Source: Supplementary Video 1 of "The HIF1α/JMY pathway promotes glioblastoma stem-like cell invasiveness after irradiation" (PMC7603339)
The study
The authors culture human glioma stem-like cell lines (TG1N and TG16, from patients with high-grade gliomas), track them by time-lapse microscopy, and test whether and how ionizing radiation affects their movement and invasiveness.

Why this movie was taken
It is part of the basic description of the lines before the radiation tests. By caption and file order it shows TG1N cells; the companion movie shows TG16, and no label in the frames confirms the line. No irradiation or drug is mentioned for it. Cells were plated on laminin and filmed from 24 h after plating. Grey transmitted-light image with no fluorescent marker, Nikon A1R confocal, 20X objective, mosaic acquisition: the straight seams and brightness steps appear to be joins between tiles of one view, not separate conditions. The legend gives one image every 10 min over 240 min, played at 10 fps, but the file has 132 frames, more than that implies, so real time per frame is unsure. No clock or scale bar is visible.

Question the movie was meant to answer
What shapes do these cells take on laminin, and how, if at all, do they move over time?

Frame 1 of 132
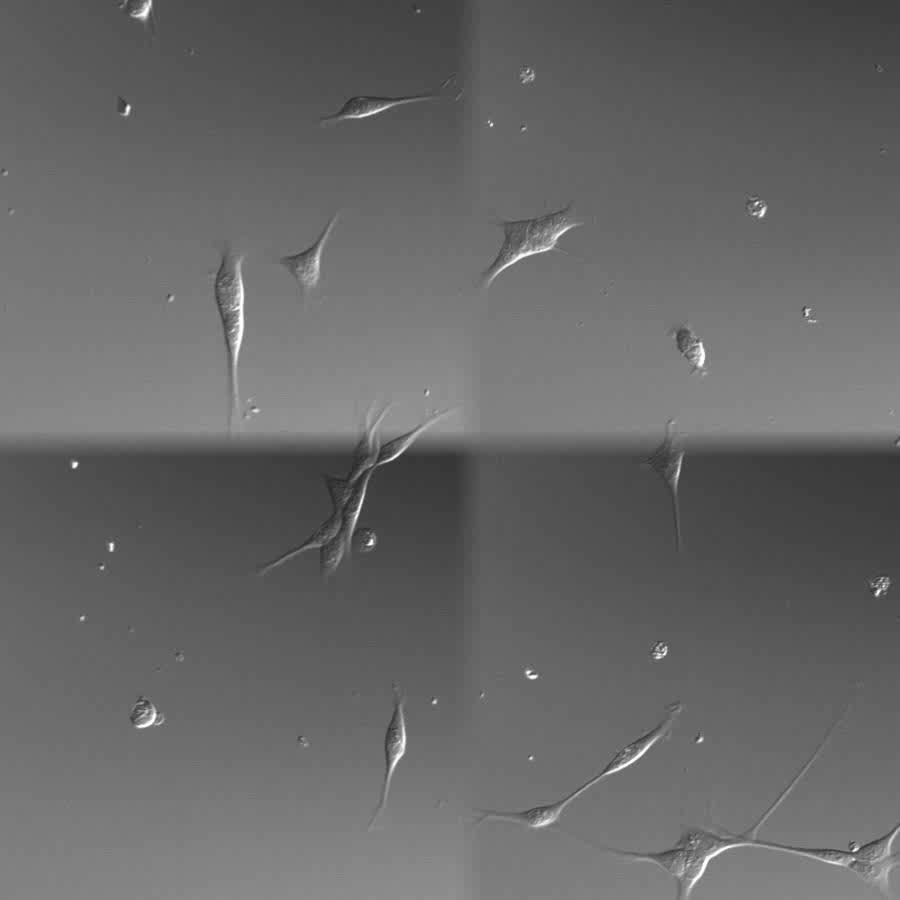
These are glioma stem-like cells, most likely the TG1N line, a day after plating on laminin, a basement-membrane protein that also lines brain blood vessels. Glioma cells generally grip laminin through integrins such as α6β1, which couple it to actin. From other work, actin polymerisation pushes out a leading process, new adhesions hold it, and myosin II hauls the nucleus and cell body forward and retracts the tail, much as in migrating neural progenitors. The movie asks which shapes this machinery gives untreated cells, and whether they travel.

At the start most cells have attached and polarised. Many are spindles with a swollen soma, presumably housing the nucleus, and one or two long tapering processes, some ending in a small spread tip that may be a growth-cone-like leading edge. Others are broader and multipolar, pulled into concave edges between anchored corners, which suggests contractile tension between adhesions. The cells are sparse, so most have free substrate around them, yet a few overlap in a cluster and others touch through thin processes. Several round, granular bodies have not spread; they could be dying, poorly attached or, for the smoother ones, dividing. A single frame gives shape, but not direction or speed.

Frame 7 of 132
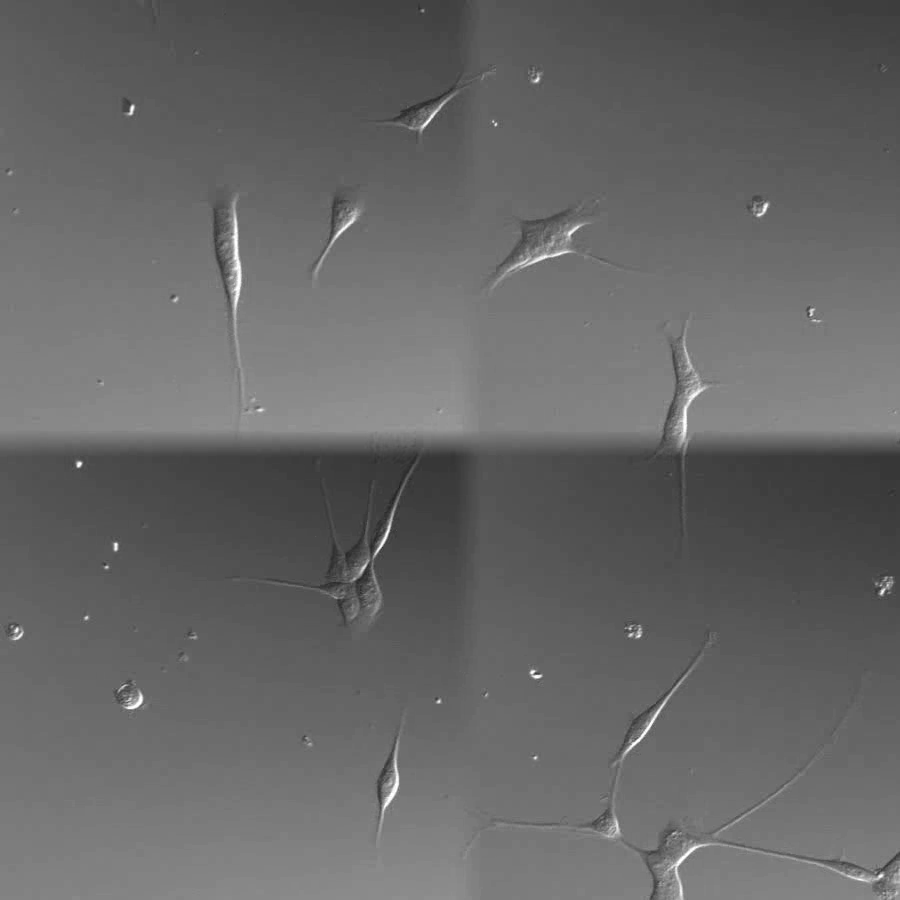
The cells are migrating, each along its own axis. A single cell that began triangular withdraws its side protrusions, widens at one end and moves that way, trailing a thin tail: a switch from several competing protrusions to one front. The large spindle beside it moves broad end first while its tail stays anchored and stretches, so the soma advances before the rear lets go. Slow turnover of rear adhesions, with myosin II pulling on them, would explain this. Neighbours head in different directions, which argues against flow or stage drift.

Contact does not stop them. A compact cell elongates and meets a neighbour end to end, while clustered somata pack closer and their thin processes lengthen, perhaps as tails left behind. By contrast, the broad multipolar cell mainly extends a fine process and barely moves, probably because its anchors pull against each other. The round body beside the cluster drifts away within a few frames, so it was unattached.

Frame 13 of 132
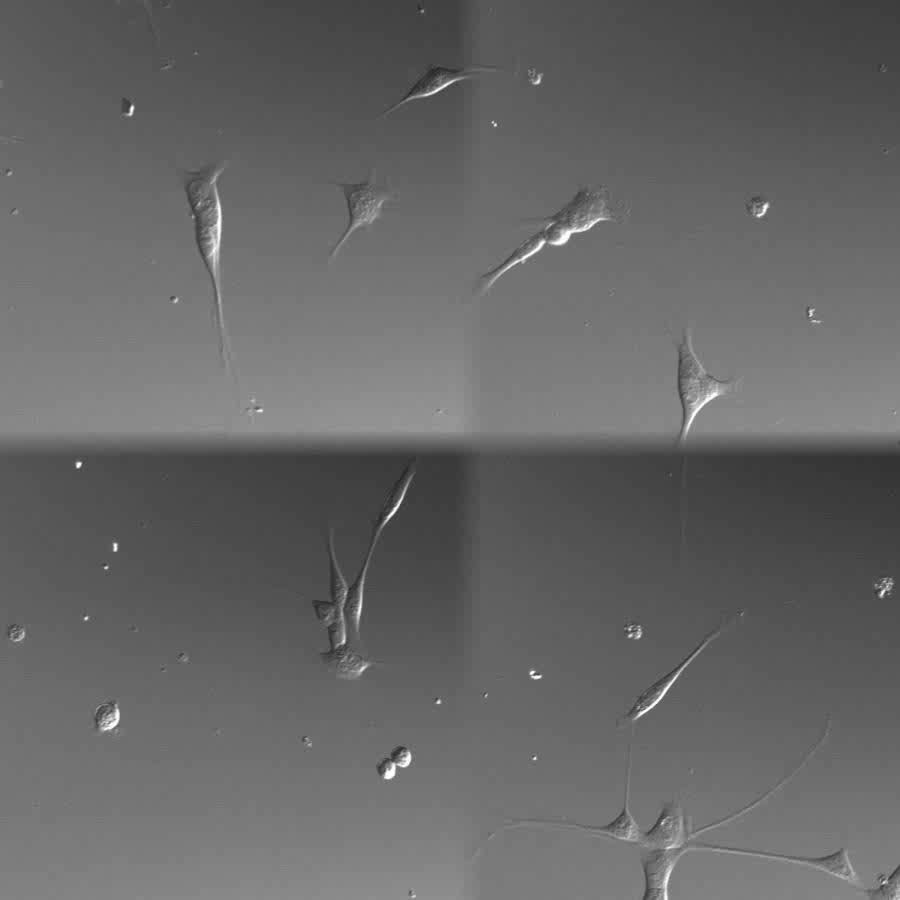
One cell has divided: the isolated spindle below the cluster keeps its two processes until frame 9, is a smooth sphere by frame 10, and becomes two touching round daughters at frame 13. Rounding so abrupt fits mitotic entry, when, from other work, cells dismantle most adhesions and stiffen their actomyosin cortex. So migration pauses for division, and these cells are cycling.

The broad multipolar cell is not held still, as I suggested earlier: it withdraws its fine process, spreads one end and narrows the other into a thick tail. The bulge at the base of that tail may be a bleb or squeezed cytoplasm, consistent with strong rear contraction, or the body of a second, overlapping cell.

The cluster is now loosening, not just packing. One soma slides up its leading process, drawing out a long tail, while others advance the opposite way behind a broad front. On the right, the two cells that met end to end draw together by frame 9 into one three-cornered outline. This is two bodies lying over each other rather than one cell gathering its rear: the side branch came from the upper partner, the long tail from the lower. So these cells overlap closely after contact instead of backing off.

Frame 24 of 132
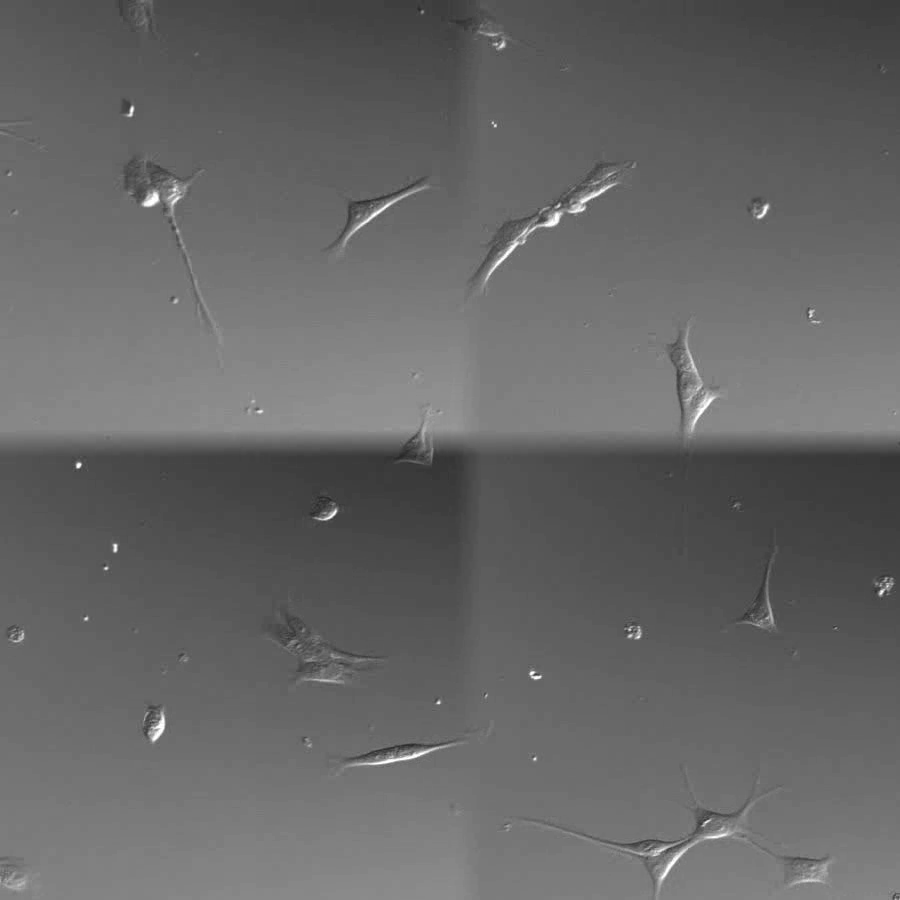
The cells are now releasing their tails, and that release breaks up the cluster. The soma that had been sliding away stays tethered by a long tail through frame 15. By frame 17 the tail is gone and the cell is a compact polygon, which then puts out a new process. A second cell leaves the cluster and is rounded by frame 22. The isolated spindle on the right also shortens abruptly, then regrows a process. Slow stretching followed by quick recoil fits rear adhesions that hold until myosin II tension exceeds their grip, freeing the cell to choose a front again.

The dividing cell's daughters re-spread within a few frames and stay aligned end to end in one spindle outline, so this polarised shape returns soon after mitosis.

The broad cell's bulge flattens by frame 16, but at frames 22–23 a smooth sphere, nearly as wide as the earlier mitotic cell, stands in the same place, and at frame 24 it is two smaller lobes. That is too large for an ordinary bleb and repeats the order of the first division, so an overlapping cell there has probably divided; crowding hides the furrow. The large spindle shows two bodies side by side from about frame 19, and one rounds up by frame 24 above a thinning, beaded tail that has not yet let go.

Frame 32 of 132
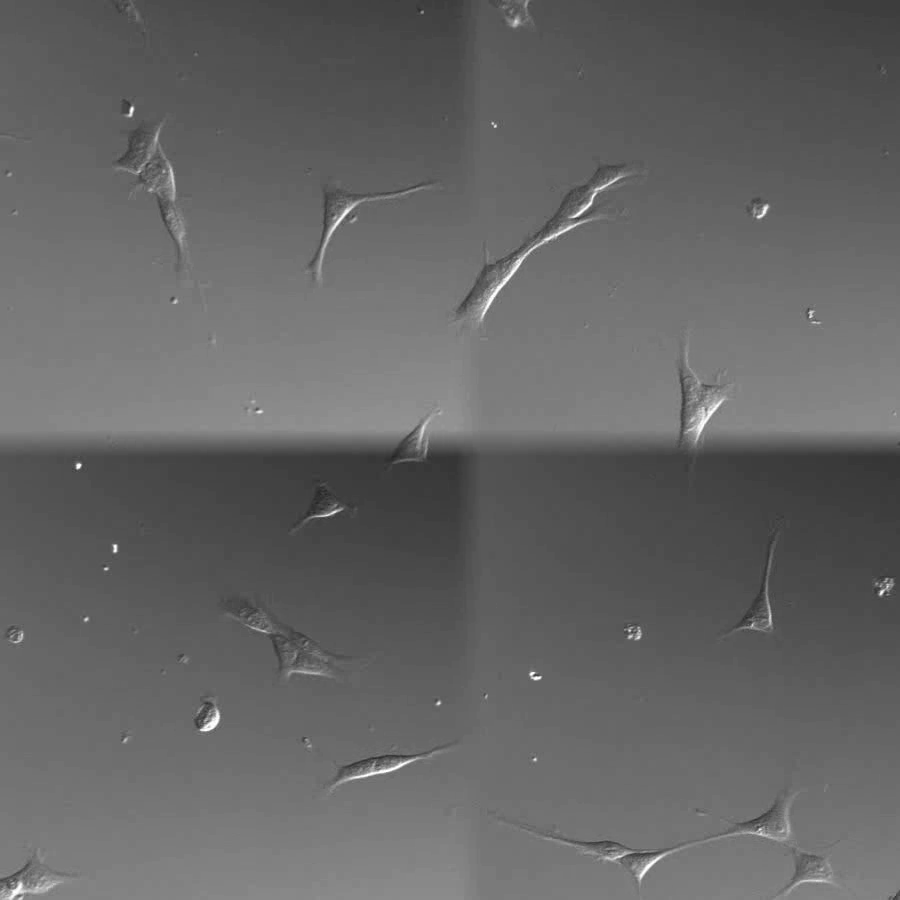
The cells are separating and choosing fronts, and two crowded units now resolve into their members. In the broad unit, the two lobes flatten at frame 25; the unit thins at its middle into two thick bodies, one advancing while the other forks at its far end. In the large spindle, the rounded body parts into two bright lobes at frame 26 that flatten by about frame 28, so it too has probably divided, although overlap with its neighbour leaves this less sure. One body then slides down into the base of the spindle's tail, taking a trailing process as its path. The far part of that tail gives way around frames 30–32, shortening quickly and leaving faint remnants, probably retraction fibres.

In the chain, the multipolar cell drops most of its branches and moves its soma toward one broad front, drawing its link to the neighbour into a long tether. A rounded cell near the cluster re-spreads into a triangle without dividing, so rounding here can mean lost adhesion rather than mitosis. Another travels steadily while still nearly round, which suggests weak adhesion can suffice, though passive drift is not excluded.

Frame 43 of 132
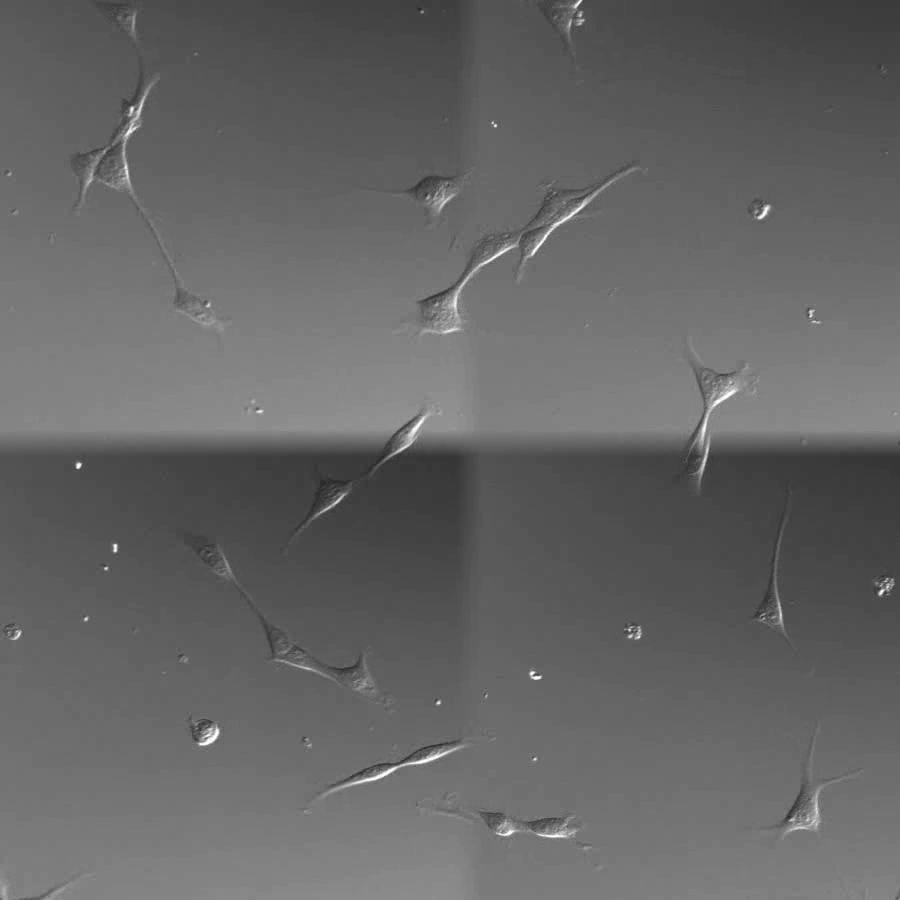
The cells are pulling apart into separate migrators, and release again sets direction. The V-shaped cell briefly holds three processes, then loses the lower one abruptly between frames 37 and 39. Its soma shifts into the opposing arm and trails a straight tail, which thins by frame 43 as a new side protrusion appears. Myosin II probably tears free the weakest anchor, letting the remaining front win.

The large spindle's leading body walks steadily away from its partners along the line of the old tail. They stay behind, so the former rear is now a front, with a thin tether drawn out between them. The broad unit now shows at least three bodies, consistent with two overlapping cells of which one divided. The mitotic spindle now pinches into two bodies, its daughters separating end to end. The triangular outline on the right also resolves into two bodies without rounding; these are the two cells that met and overlapped at frames 6–9, so this is parting, not division.

In the chain, the tether detaches from its neighbour at frame 37, then its free end is reeled in more slowly. Elsewhere two lone cells meet tip to tip, so contacts form as well as break.

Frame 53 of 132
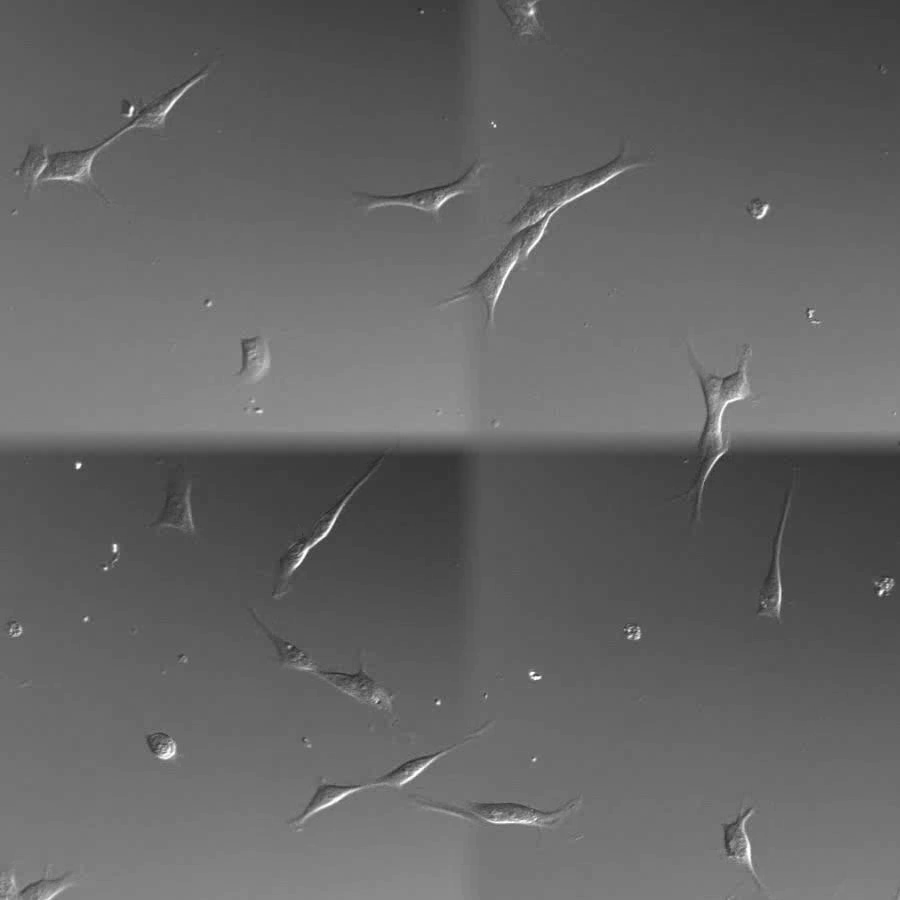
The stretched cells are now letting go of their partners, and each release turns a long cell into a compact, broad-fronted one. The cell tethered to the upper cluster thins its tail through frame 50, loses it by 51, and by 53 is a fan well ahead of its old position. A second tethered cell, leaving the three-body chain, breaks free around frames 48–50 and spreads too. The lone cell on the right drops its long tail between frames 51 and 53. Freed membrane and actin probably feed the new front as rear tension falls.

Contact still does not repel these cells. The upper member of the tip-to-tip pair slides its soma onto its partner, so the former spread tip becomes the tail, a reversal of polarity. In the large chain, the middle soma slides up alongside its neighbours, while the lowest cell replaces its broad front with two narrow processes and draws back. Cells probably use one another as tracks, though shared use of the same laminin could look alike.

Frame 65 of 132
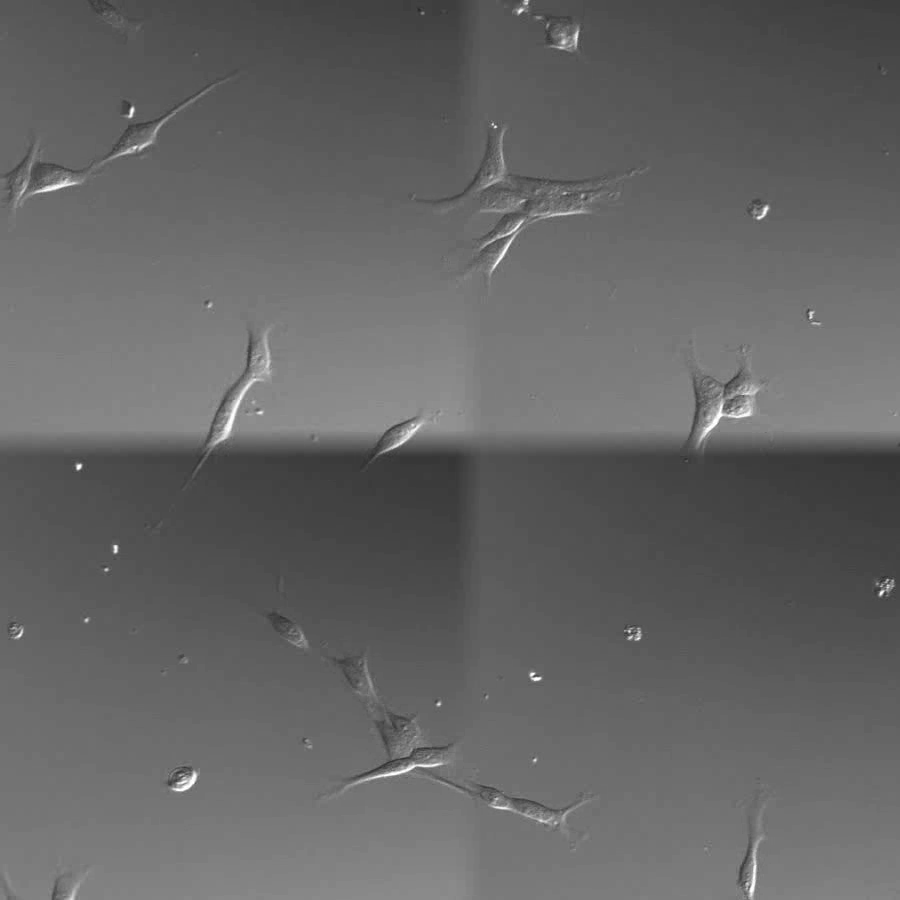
The cells are now rejoining as well as separating, so contacts here are transient. The two-bodied spindle comes apart between frames 55 and 57, leaving a nearly round cell at each end. Both re-spread by about frame 59 without dividing, which fits recoil after a stretched link failed, with myosin II tension suddenly unopposed, rather than mitosis. The lower one then trails close behind a neighbouring pair, whose lead cell has reached the cells below, building a loose chain.

On the right, a cell reverses: its soma moves into its long process, probably using it as a ready-made leading process, and reaches the small cluster by about frame 63. The compact cell at left likewise elongates and meets the fan-shaped cell end to end, while the V-shaped cell moves against the large cluster. So many meetings could reflect attraction or guidance along trails, but chance encounters on uniform laminin are not excluded. The free round body shifts without spreading, so it remains weakly attached.

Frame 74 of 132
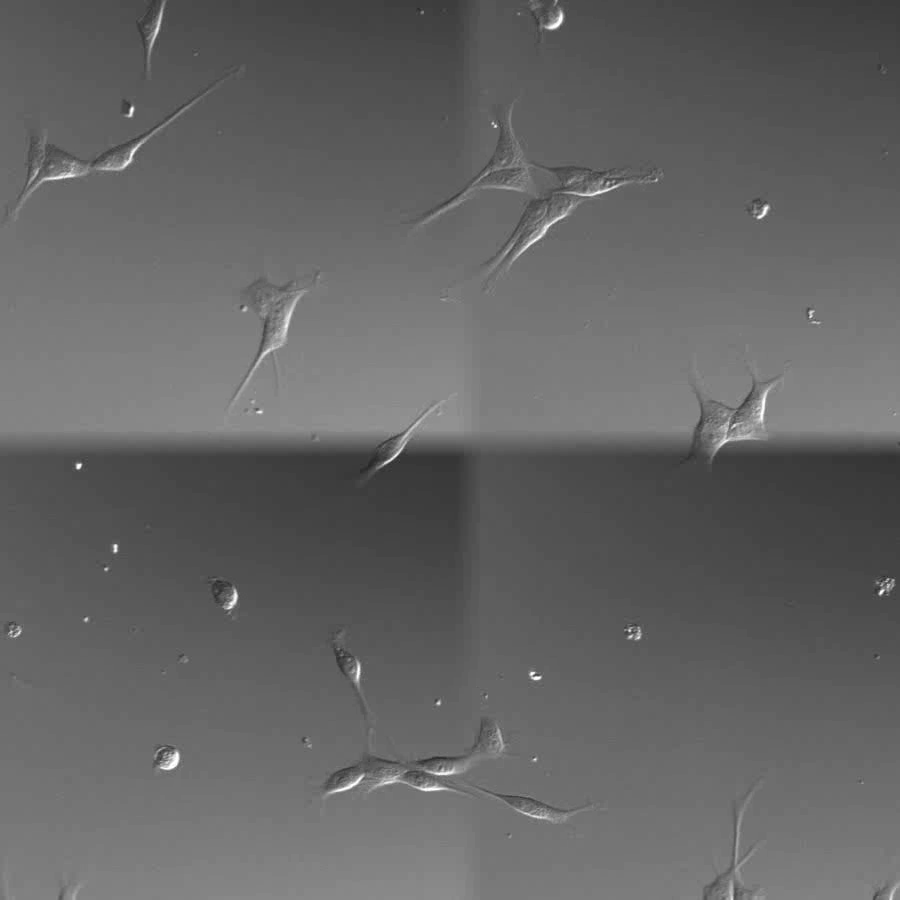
The loose chain comes apart again, because its members do not advance together. By frame 67 its rearmost cell has lost its link and recoiled into a compact body. The cell regains a pointed tip around frames 68–71, then rounds again and has not spread by frame 74, so re-spreading after release is not always quick; weak adhesion or approaching mitosis could explain this. The next cell stays tethered as its bridge to the chain thins, while it holds a small front at the far end. The bridge survives to frame 74, so the opposing pulls are probably near balance. Further along, a cell slides over its neighbours and spreads a broad front by frame 71.

At the upper margin a spread cell becomes a smooth sphere at frames 72–74 while keeping thin processes, which looks like mitotic entry.

The end-to-end pair advances instead as a unit: the fan widens, the follower draws alongside and its long tail is reeled in. The lone spindle creeps forward to about frame 71, then backs up by frame 74, turning its leading process into a lengthening tail. The V-shaped cell pulls away from the large cluster, leaving a thin sheet between them.

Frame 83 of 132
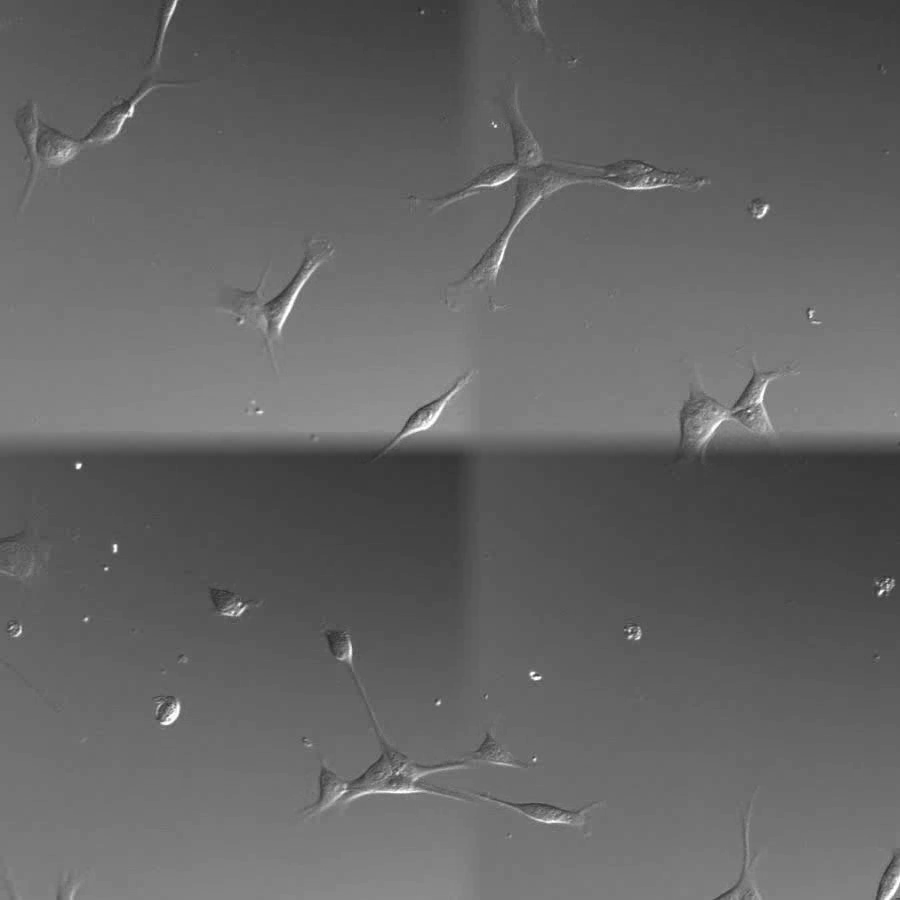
The cells keep revising their direction, and groups split when members commit to opposing fronts. The lone spindle backs up until about frame 77, then reverses: its soma moves into the process that had been trailing. Both ends evidently stay able to lead, so polarity is probably an unsettled contest between two fronts.

The rounded cell at the upper margin divides: it is two touching spheres at frame 75, and these flatten from frame 76, so re-spreading again follows quickly.

In the advancing pair, the long tail retracts by frame 77, and that cell then spreads a front away from the fan, so the pair no longer moves as a unit. In the large cluster, one cell walks outward on a thinning link while another slides into its forked process, which fuses visually into one arm. The V-shaped cell now looks like two bodies, one touching the cluster again.

The tethered cell fills its far front and becomes compact, yet its bridge straightens and holds, suggesting sustained tension. The recoiled chain cell turns angular and puts out a small process without dividing, favouring delayed re-adhesion over the mitosis I considered.

